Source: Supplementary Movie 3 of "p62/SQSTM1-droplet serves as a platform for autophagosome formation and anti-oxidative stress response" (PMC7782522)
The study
P62 is an adaptor protein that binds ubiquitin and is itself a substrate of selective autophagy. It collects into micrometre-sized structures in the cytoplasm. The authors study the physical properties of these structures, how autophagy deals with them, and what they do in cells and in mouse liver.

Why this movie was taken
It is part of the basic description of p62 structures in Huh-1 cells, a human hepatocellular carcinoma line with high endogenous p62. Cells were made to express GFP-p62 and used 24 h later for fluorescence recovery after photobleaching (FRAP): a p62 structure is bleached with a laser for about 3 s and then filmed by confocal microscopy. One greyscale panel; brightness is GFP-p62 fluorescence. The printed clock runs from 0 to 20 min; scale bar 500 nm. It is unsure whether the first frame is before or after the bleach, and whether the whole structure or only part of it was bleached.

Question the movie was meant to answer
How does the GFP-p62 signal of the structure behave over time around a laser bleach?

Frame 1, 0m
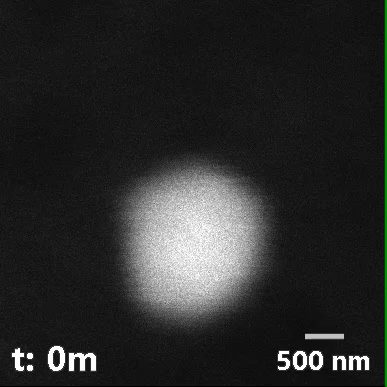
In this Huh-1 hepatoma cell, p62 has gathered into a single rounded body about 2 µm across, far brighter in GFP-p62 than the cytoplasm around it. From other work, p62 self-assembles through its PB1 domain into filaments, and its UBA domain binds ubiquitin chains. Multivalent contacts between the two concentrate p62 with ubiquitinated cargo, while its LIR motif binds LC3-family proteins and its KIR motif binds KEAP1, linking the body to autophagy and to NRF2 signalling. Whether such a body is a liquid-like condensate or a solid aggregate determines whether its molecules can rearrange and exchange with the cytosol.

Bleaching tests this by destroying GFP fluorescence without removing p62. Signal can then return only as unbleached GFP-p62 moves in, either from elsewhere in the body or from the dilute cytosolic pool, so its speed and extent report mobility.

At present the body looks intact: GFP-p62 fills it without a dark zone, brightest toward the middle and fading at the rim, as expected for a filled, roughly spherical body under blur. This is probably the pre-bleach state, although a uniform partial bleach cannot be excluded. The round outline fits a liquid-like body with surface tension, but shape alone does not prove fluidity.

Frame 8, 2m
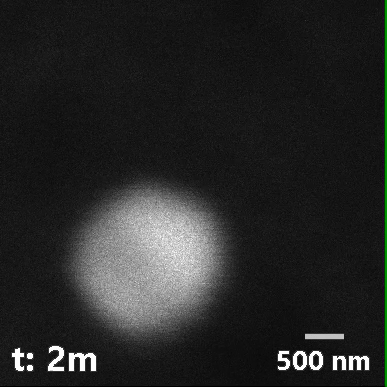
The p62 molecules are rearranging inside the body, as expected of a viscous liquid rather than a rigid aggregate. The laser bleached only an off-centre spot roughly half a micrometre wide, which confirms that the opening frame was pre-bleach. The spot then refills gradually: its centre has about 15% of the opposite flank's brightness in the first scan after the bleach, a little over half at 1 min and about two thirds at 2 min, leaving a broad gradient across the body.

Bleached and unbleached GFP-p62 are probably swapping places by diffusion as PB1 and ubiquitin contacts break and re-form. Taking tens of seconds to cross a few hundred nanometres is far slower than for free cytosolic protein, which fits a dense, crosslinked network.

The opposite flank drops by about a sixth at the bleach, from stray bleaching or focus, but then holds steady while the spot fills, so the section's total signal rises by about 15%. Mixing within this plane alone would have dimmed the flank. Unbleached p62 is therefore probably also arriving from above and below the plane, or from the cytosol, though recovery of GFP from a reversible dark state or a focus shift could contribute. Between two scans near 1 min the dim patch swings by roughly 60° around the body and then partly back, so the body probably turns as it drifts, which could also bring unbleached material into view.

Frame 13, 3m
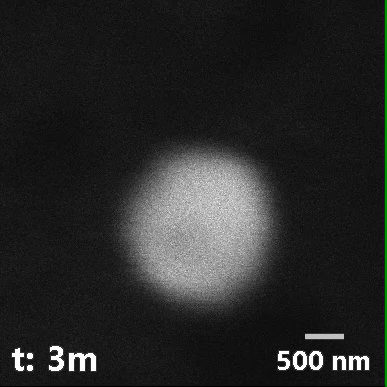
The p62 body is close to finishing its internal mixing. The side-to-side imbalance seen at 2 min shrinks to roughly half of its excess over the next minute or so, and GFP-p62 now looks nearly even across the body. It evens out because the bleached side keeps brightening, by nearly a tenth, while the unbleached flank stays within a few percent of its level. The total signal of the section changes little. Redistribution of p62 already inside, including from above and below the plane, remains the simplest explanation, but an unchanged flank means that a small supply from the cytosol cannot be excluded.

The contrast between the two sides has faded with a time constant of a little over a minute since the bleach. For a body this size, that suggests diffusion of very roughly one to a few thousandths of a square micrometre per second, a viscous interior probably slowed by multivalent bonds. A faint dim patch off-centre in the latest frame may be residual bleached p62 or a less mobile region, but it is too weak and intermittent to count as a renewed loss.

The body shifts by somewhat under a micrometre yet stays round, so it moves as one cohesive unit, probably carried by cytoplasmic or cell motion.

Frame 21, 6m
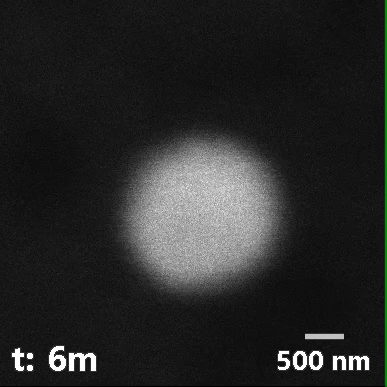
The p62 body has essentially finished mixing and is now holding a near steady state. The dim off-centre patch seen at 3 min fades within about a minute, and GFP-p62 then stays almost even across the interior, with only faint unevenness that comes and goes. This makes residual bleached p62 still dispersing a better explanation for the patch than a fixed, immobile core, and suggests that most p62 inside can exchange partners.

The interior settles at about three quarters of its starting brightness and stays within a few percent of that. Its cross-section, however, is about 4% wider at 5–6 min, so the total GFP-p62 in the section climbs to roughly nine tenths of its starting value. Slow import from the dilute cytosolic pool could do this, but so could a small change of focus through an uneven body. No net import can therefore be resolved in these three minutes, and one optical section cannot show how much slower exchange across the surface is than internal rearrangement. Ongoing imaging bleach could also mask slow import.

The body wanders by roughly half a micrometre and back, probably carried by cytoplasmic motion. Its outline becomes slightly angular or oblong, then rounder, which could reflect a deformable, liquid-like surface or just movement during scanning.

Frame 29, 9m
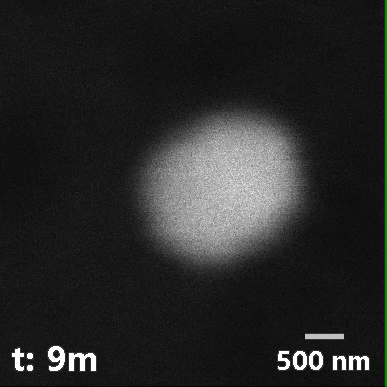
The p62 body keeps its GFP-p62 well mixed while its outline departs from a sphere. From about 7 min it becomes slightly oval with flattened flanks, and it keeps much the same long axis through 9 min. That persistence makes scanning motion alone a less likely explanation than it was for the brief angularity before 6 min. Neighbouring organelles or cytoskeleton may be pressing on a soft body whose surface tension rounds it only slowly, but rotation of an already uneven body through the focal plane could look the same. A lasting oval therefore does not by itself prove fluidity.

The dark spot does not return, and brightness shows only small fluctuations with no sustained rise, so import of fresh p62 from the cytosol remains undetectable. One half looks marginally brighter by 9 min, probably from tilt or thickness rather than new bleaching. The body also moves about 0.4 µm as a unit, without visible fission or shrinkage.

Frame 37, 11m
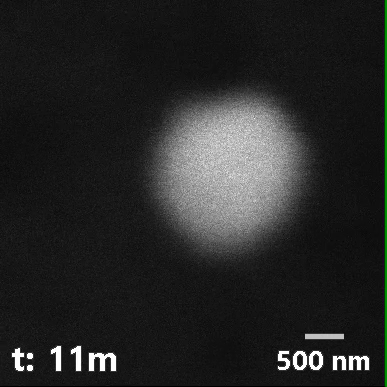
The p62 body is still well mixed, and its contents stay together while its oval outline slowly relaxes. The oval seen at 9 min persists in weakened form to about 11 min along much the same long axis, with its length-to-width ratio falling from about 1.2, and in the latest scan it drops to about 1.1, no more than before the bleach. Flattened flanks and blunt corners shift from scan to scan on top of it around 10 min. An oval lasting some four minutes is too long for motion during scanning alone. A soft body squeezed by neighbouring structures and then rounding under surface tension would behave this way, and so could an uneven body that turns. The most skewed outline coincides with a jump of about 0.4 µm that reverses by the next scan, so motion probably exaggerates that one.

GFP-p62 remains nearly even, with only a slight gradient toward one side at 11 min, probably from tilt or focus. Brightness shows no sustained rise, so net import of fresh p62 from the cytosol is still undetectable. Nor does the body visibly split or shrink, giving no sign of autophagic removal over this interval.

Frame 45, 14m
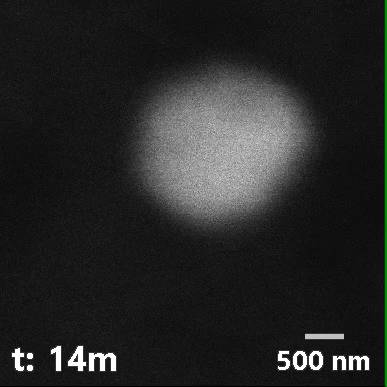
The p62 body is deforming or turning as one cohesive unit while its molecules stay well mixed. It is nearly round at 12 min, then develops a flattened flank beside a blunt corner that lasts through 13 min. By 14 min the corner lies further around the rim, a different flank is flat, and the body is broader than it is tall. Because the asymmetry persists over several scans, motion during scanning is a weaker explanation than it was at 11 min.

The shifting corner could mean that an uneven body is rotating, or that neighbouring organelles or cytoskeleton are pressing on a soft one. If it is liquid-like, slow rounding would fit a viscous, crosslinked p62 network with weak surface tension, but the outline alone cannot decide.

The interior dims by about a tenth between two scans near 13 min and is a little dimmer at 14 min, most along one edge, while the outline widens. The section's total signal falls much less. Gradual imaging bleach would not act in a single step, so a tilt, a shift of focus or flattening of the body explains this better than p62 loss. Net import remains undetectable, and no fission or clear shrinkage is visible.

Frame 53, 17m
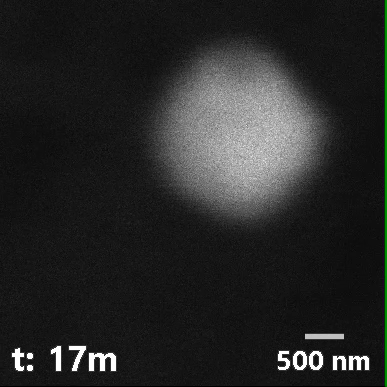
The p62 body is probably being dented locally by its surroundings while it stays in one piece. A shallow dent, some 50–60 nm deep, appears on one shoulder for two scans at about 16 min and is gone by 17 min, when the flank between the opposite shoulder and the blunt corner has flattened to well under half of its usual bulge. The corner is blunted in the scan where the dent first appears, then returns on the same side, so simple in-plane rotation of a rigid, uneven body, one option at 14 min, now fits less well. A free droplet would stay rounded outward, so the dent hints at contact with unlabelled organelles, membranes or cytoskeleton. Out-of-plane turning or motion during scanning could still mimic it.

GFP-p62 remains continuous, but the half bearing the corner has been brighter since about 14–15 min, with a difference of about a quarter across the body. With internal mixing taking only minutes, a lasting bias is more likely a difference in thickness or focus than trapped bleached p62. No sustained brightening indicates net import, and the dent does not progress to fission or visible loss of material.

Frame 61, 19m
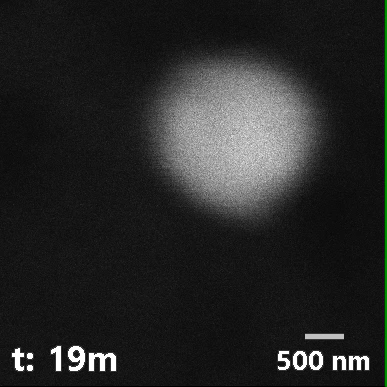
The p62 body loses its flattened flank and blunt corner soon after 17 min, and by about 18 min that side bulges outward as fully as a circle would. Recovery within about a minute is what a soft, viscous body would do once a neighbouring structure stopped pressing on it, with surface tension pulling the boundary back. It also argues against the corner being a permanent feature of a rigid aggregate, although turning out of the focal plane could still hide it.

The rounding does not last. The body briefly becomes narrower and taller, recovers its width, and by 19 min tapers to a blunt tip at a different part of the rim. The narrow shape is so brief that motion during scanning may contribute.

The brightness difference seen at 17 min roughly halves as the corner disappears, and what remains turns toward the part of the rim that later forms the tip. A bias that moves with the outline supports a thickness or focus effect over trapped bleached p62. GFP-p62 remains continuous, with no sustained brightening, fission or clear shrinkage, so neither net import nor autophagic removal is evident.

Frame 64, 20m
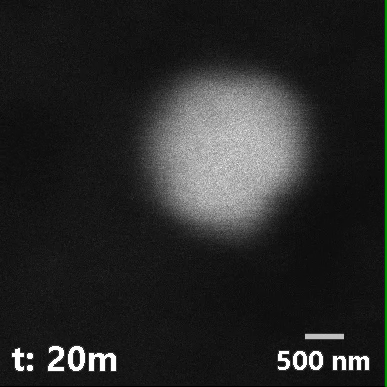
The p62 body ends the movie as one cohesive, well-mixed unit that is still being reshaped locally. The tip seen at 19 min blunts as the neighbouring flank flattens, and in the last scan that flank has a notch some 25 nm deep beside a rounded lobe. An unlabelled organelle, filament or membrane may be pressing there. From other work, autophagic vesicles gather around p62 bodies and autophagosomes form there (PMC10643672), but nothing here marks one. The notch appears in a single scan, just after the body has shifted about 0.3 µm and nearly stopped, so its persistence is unknown and out-of-plane turning remains possible. It is too shallow to call fission.

GFP-p62 stays nearly even across the body, and the bleached spot has not returned. The interior brightens by several percent over the last three scans, too briefly to tell supply from focus. Overall, the bleached spot filled within minutes, which fits a viscous, liquid-like body. The interior stays about a fifth dimmer than before the bleach, but the section is slightly wider and its total signal ends close to the starting value. Supply from the cytosol is therefore neither shown nor excluded, and imaging bleach could hide more.

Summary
P62 self-assembles through PB1 and binds ubiquitin chains through UBA. In other work, these multivalent contacts concentrate it into bodies that can be liquid-like but viscous (PMC5939046). Here one body about 2 µm across starts intact and filled with GFP-p62 (0 min). The laser then bleaches an off-centre spot about half a micrometre wide. The spot's centre has about 15% of the opposite flank's brightness in the first scan after the bleach, a little over half at 1 min and about two thirds at 2 min. Only a slight dim patch is left at 3 min, and it is nearly gone by 4 min. GFP-p62 then stays fairly even to 20 min, at roughly 70–80% of its starting brightness in the interior. Bleached and unbleached p62 have therefore probably mixed inside a viscous body. The body travels over a micrometre as one unit and probably turns. It is oval from about 7 to 11 min, and later flattens and rounds repeatedly, with a dent at 16 min, a flattened flank at 17 min and a notch at 20 min. No fission or visible loss of p62 occurs.

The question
The movie answers this partly. Qualitatively it is clear: the 0 min frame is pre-bleach, and only part of the body was bleached. GFP-p62 signal in the spot recovers with a half-time of roughly 45 s and evens out by about 4 min, as the 3 and 11 min frames show. This is faster than the mean of 3.7 min reported for GFP-p62 droplets in Huh-1 cells after a central bleach (PMC8649403). The unbleached flank loses about a sixth at the bleach but does not dim further while the spot fills, so mixing within the imaged plane cannot be the whole story. p62 from above and below the plane, supply from the cytosol, or recovery of GFP from a dark state must add signal. The movie cannot separate these, nor give a firm mobile fraction: this is one body in one optical section, without an unbleached reference, and it moves through focus while imaging bleach is uncorrected.

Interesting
First, the body's surface is dented and recovers, as in the dent at 16 min and the flank that flattens at 17 min and bulges again by 18 min. Organelles, cytoskeleton or autophagic membranes might be pressing on a soft body. Confidence is moderate that it deforms and low about the cause. Fast 3D imaging with membrane, LC3 and cytoskeleton markers would test this.

Second, the section's total GFP-p62 falls to about 70% of its starting value at the bleach, regains about half of the loss by 3 min, and ends close to the starting value, with an outline about 5% wider. The paper's GFP-Keap1 bleach movie also gains signal early without its unbleached flank dimming. Import could enlarge and brighten the body, but out-of-plane mixing explains the early gain and focus change could explain the later widening. Confidence is moderate for the early gain and low for import. Volume measurements and whole-body bleaching would separate these.

Third, evening out inside takes minutes, while the interior stays about a fifth dimmer for the rest of the movie. This could mean that exchange with the cytosol is slower than internal mixing, through a small dilute pool or a barrier at the surface, or that imaging bleach balances import. Confidence is low. Paired partial and whole-body FRAP, with PB1 or UBA mutants, would test it.

